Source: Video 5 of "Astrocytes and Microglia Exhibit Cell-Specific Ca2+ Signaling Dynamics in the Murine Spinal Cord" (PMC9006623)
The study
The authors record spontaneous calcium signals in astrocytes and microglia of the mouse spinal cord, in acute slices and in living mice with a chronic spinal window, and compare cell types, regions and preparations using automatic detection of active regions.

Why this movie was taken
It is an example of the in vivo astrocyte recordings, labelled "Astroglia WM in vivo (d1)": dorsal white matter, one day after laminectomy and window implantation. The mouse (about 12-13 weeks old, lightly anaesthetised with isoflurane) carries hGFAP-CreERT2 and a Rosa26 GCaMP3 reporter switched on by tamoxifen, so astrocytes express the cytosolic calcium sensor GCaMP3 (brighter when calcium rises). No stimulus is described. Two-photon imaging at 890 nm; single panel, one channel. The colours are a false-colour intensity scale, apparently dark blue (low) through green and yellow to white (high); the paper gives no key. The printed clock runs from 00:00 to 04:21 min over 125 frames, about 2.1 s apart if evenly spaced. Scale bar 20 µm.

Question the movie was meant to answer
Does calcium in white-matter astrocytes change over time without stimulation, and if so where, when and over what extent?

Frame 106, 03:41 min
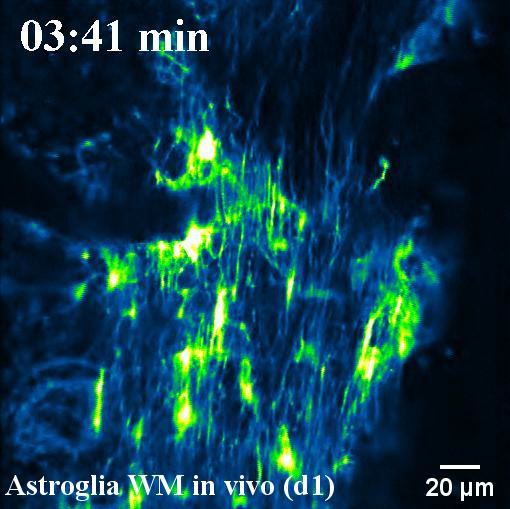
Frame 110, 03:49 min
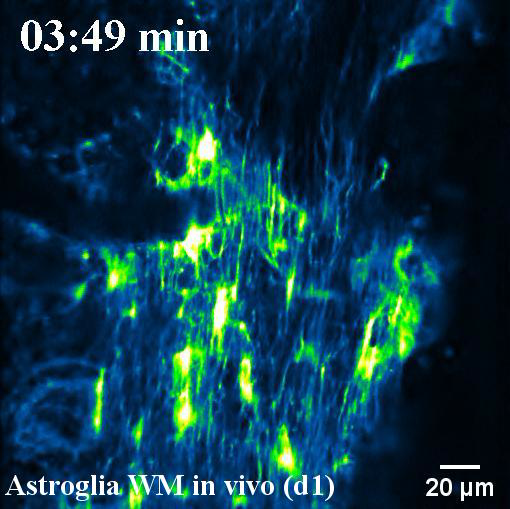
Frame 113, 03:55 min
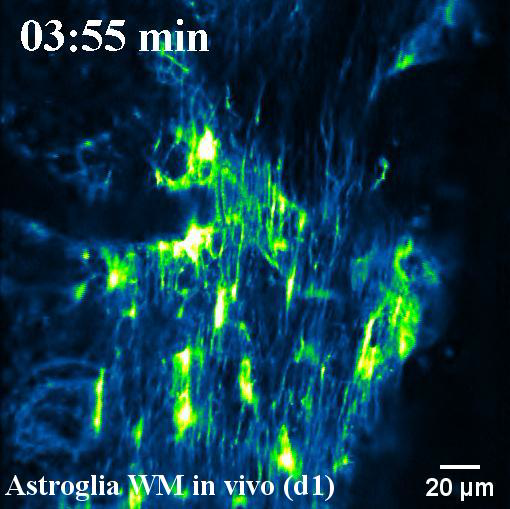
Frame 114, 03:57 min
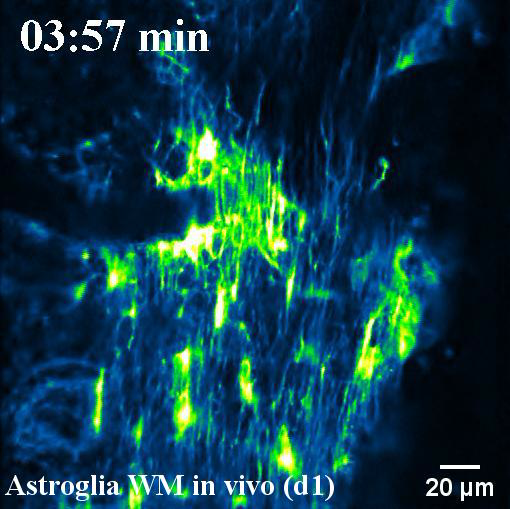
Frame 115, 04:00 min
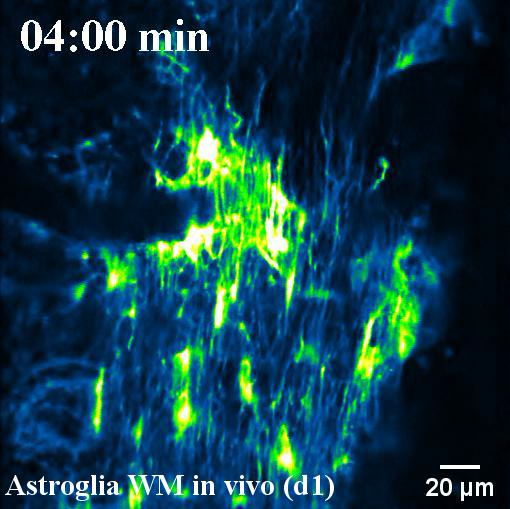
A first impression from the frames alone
Each regional rise recruits a different but overlapping set of astrocyte domains. Seen: the first rise fills the elongated soma and processes below the vessel edge; the second is centred on the bridge and far-side group; the third is strongest in the far-side group, spindle-shaped body and lowest large soma, while the elongated soma stays out and the bridge joins weakly. Established: IP3 receptors and stores need time to recover after release. Inference: a recently active domain may be temporarily refractory, so activity rotates between domains even if a common input drives all of them. Different input tracts for each event would look the same.

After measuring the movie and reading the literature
Three glial calcium surges light different, overlapping patches
In one recording from a living mouse's spinal cord, three bursts of astrocyte calcium about 18 seconds apart each lit a different but partly shared patch, and overall, tissue that had just fired was not clearly less likely to fire again, so the idea that cells rest after firing is not supported, though three bursts cannot rule it out.

The test that would settle the proposed cause, paired evoked events or many events per domain, cannot be run on this movie: it has three spontaneous events and no recorded input.

The pattern the first reader described is real in 3 of 3 events. In the last 40 s of this recording of dorsal white-matter astrocytes, the first rise fills the elongated cell and its neighbours below the vessel edge; the second is centred on the bridge and far-side group; the third is a strip along the fibres through the far-side group, the spindle and the lowest soma. The elongated cell goes 233 to 374 in the first and only 221 to 238 in the third; the lowest soma is flat in the first two and goes 253 to 432 in the third. Nothing moves by more than 0.1 px and a dark control stays flat. Of 342 active blocks, 12 join all three and 210 only one.

The interpretation is not supported. If active patches became temporarily unresponsive, their chance of joining the next event should fall. It rises in two of three event pairs (37/109 vs 13%; 98/155 vs 14%) and is level in the third (21/109 vs 22%). Comparing each responder with its nearest non-responder gives 38 vs 30%, 67 vs 36% and 23 vs 21%. Of 222 event-3 blocks, 115 had joined neither earlier event, so recovery from those events does not explain their timing.

Several measurements go the other way. Between x 240 and 270, event-2 responders joined event 3 less often (37/48 vs 42/44). At a stricter threshold, event-1 blocks joined event 3 in 3/57 cases against 15%. Within event 1, stronger responders responded less later (partial rho about -0.25), and the bridge is strong then weak. Generally responsive tissue could also mask fatigue. Weak local refractoriness remains possible.

The simpler reading, about 75%, is that each event has its own location and extent, and overlap is where footprints intersect. Whether a local trigger or a tract of axons sets the location is untested. Rising activity over the recording (93.8 to 127.2) may explain why events cluster at the end; lightening anaesthesia is a guess.

Of four other movies opened, only day 2 has two regional rises, 170 s apart with no shared blocks. Figure 4A plots a bridge peak at 04:00 and a lowest-soma peak near the end, with no comment on changing membership in the passages read. The nearest work, in cortex, already shows loose local coordination. What is left is one more example, in spinal white matter.

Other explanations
1. Refractory rotation under a shared drive (first reader): about 20% that it contributes materially, including about 10% as the main cause. For: elongated soma nearly out of events 2 and 3; bridge weak at 3; 77 vs 95% at x 240-270; 5 vs 15% at threshold 0.5; negative within-event-1 correlations. Against: overall joining raised in 2 of 3 pairs and level in 1 of 3; far-side and upper ring soma fire twice; 115 of 222 event-3 blocks skipped events 1 and 2 without having joined either. Decisive test (paired evoked events, many events per domain): not possible here.

2. Different axon tracts active at each event: about 30%, inside the best reading and not separable from a local trigger. For: event 3 is a fibre-aligned strip. Against: nothing direct; no axonal signal recorded.

3. Arousal, lightening anaesthesia or tissue response one day after surgery, raising overall excitability: may explain the clustering at the end (mean of kept blocks 93.8->127.2 from first to last 20 frames) but not the patches, since the right patch and left cell do not join sharply. Untested: no physiology recorded.

4. Artefact (drift, focus, display): under 5%. Shift at most 0.1 px, stable dark control, adjacent territories with different time courses. A slow z change could add to the ramp, not to the 2-6 s events.

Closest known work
Nearest: PMC387267 (passages opened), Hirase 2004, anaesthetised rat cortex: spontaneous astrocyte events with broad 10-100 s correlation, and local coordination increased by bicuculline. Same: limited, local coordination. Differs: cortex, cell somata, no event-by-event membership or repeat test.

PMC2424136 (passages opened), cortical L1 and L2/3 astrocytes, anaesthetised rat: mostly weak correlation with sporadic highly correlated groups, largely independent of neural activity. Differs: cortex, no sequence of overlapping territories.

PMC4632942 (passages opened), awake mouse visual cortex: spontaneous calcium domains with variable patterns. Differs: within-cell scale.

PMC4853475 (passages opened), spinal dorsal horn: large-scale astrocyte responses to strong stimuli, suppressed by anaesthesia. Differs: stimulus-evoked, awake.

PMC3468146 (passages opened), spinal astrocytes after sensory stimulation: nothing on spontaneous overlapping events in the passages read.

PMC6981284 (passages opened), cortex: responses shrink over repeated foot shocks, a history effect over repeated conditioning trials, not shown there as store recovery.

Left as new: one description, in white matter of the living spinal cord, of three spontaneous multicellular rises with partly shared footprints. Searches for refractory periods and white-matter astrocyte calcium gave no closer match.

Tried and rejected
A plain minus-before map for event 2 gave a false fall in event 1's territory, which was still decaying; replaced by a baseline from before and after. For a convex decay this still underestimates event 2 there, so it works against repeat firing. Shift null of footprints: event 1-3 overlap is ordinary (0.53-0.69 of shifts at or below observed), 1-2 is 0.84-0.88 and 2-3 is 0.91-0.99; none is low. The interval histogram from rolling detection was not used, since decaying and ramping blocks inflate it. The x 270-310 strata are uninformative for event 3, as all blocks joined. Propagation speed was not estimated: most of each event's area fills within 1-2 frames of about 2.1 s.

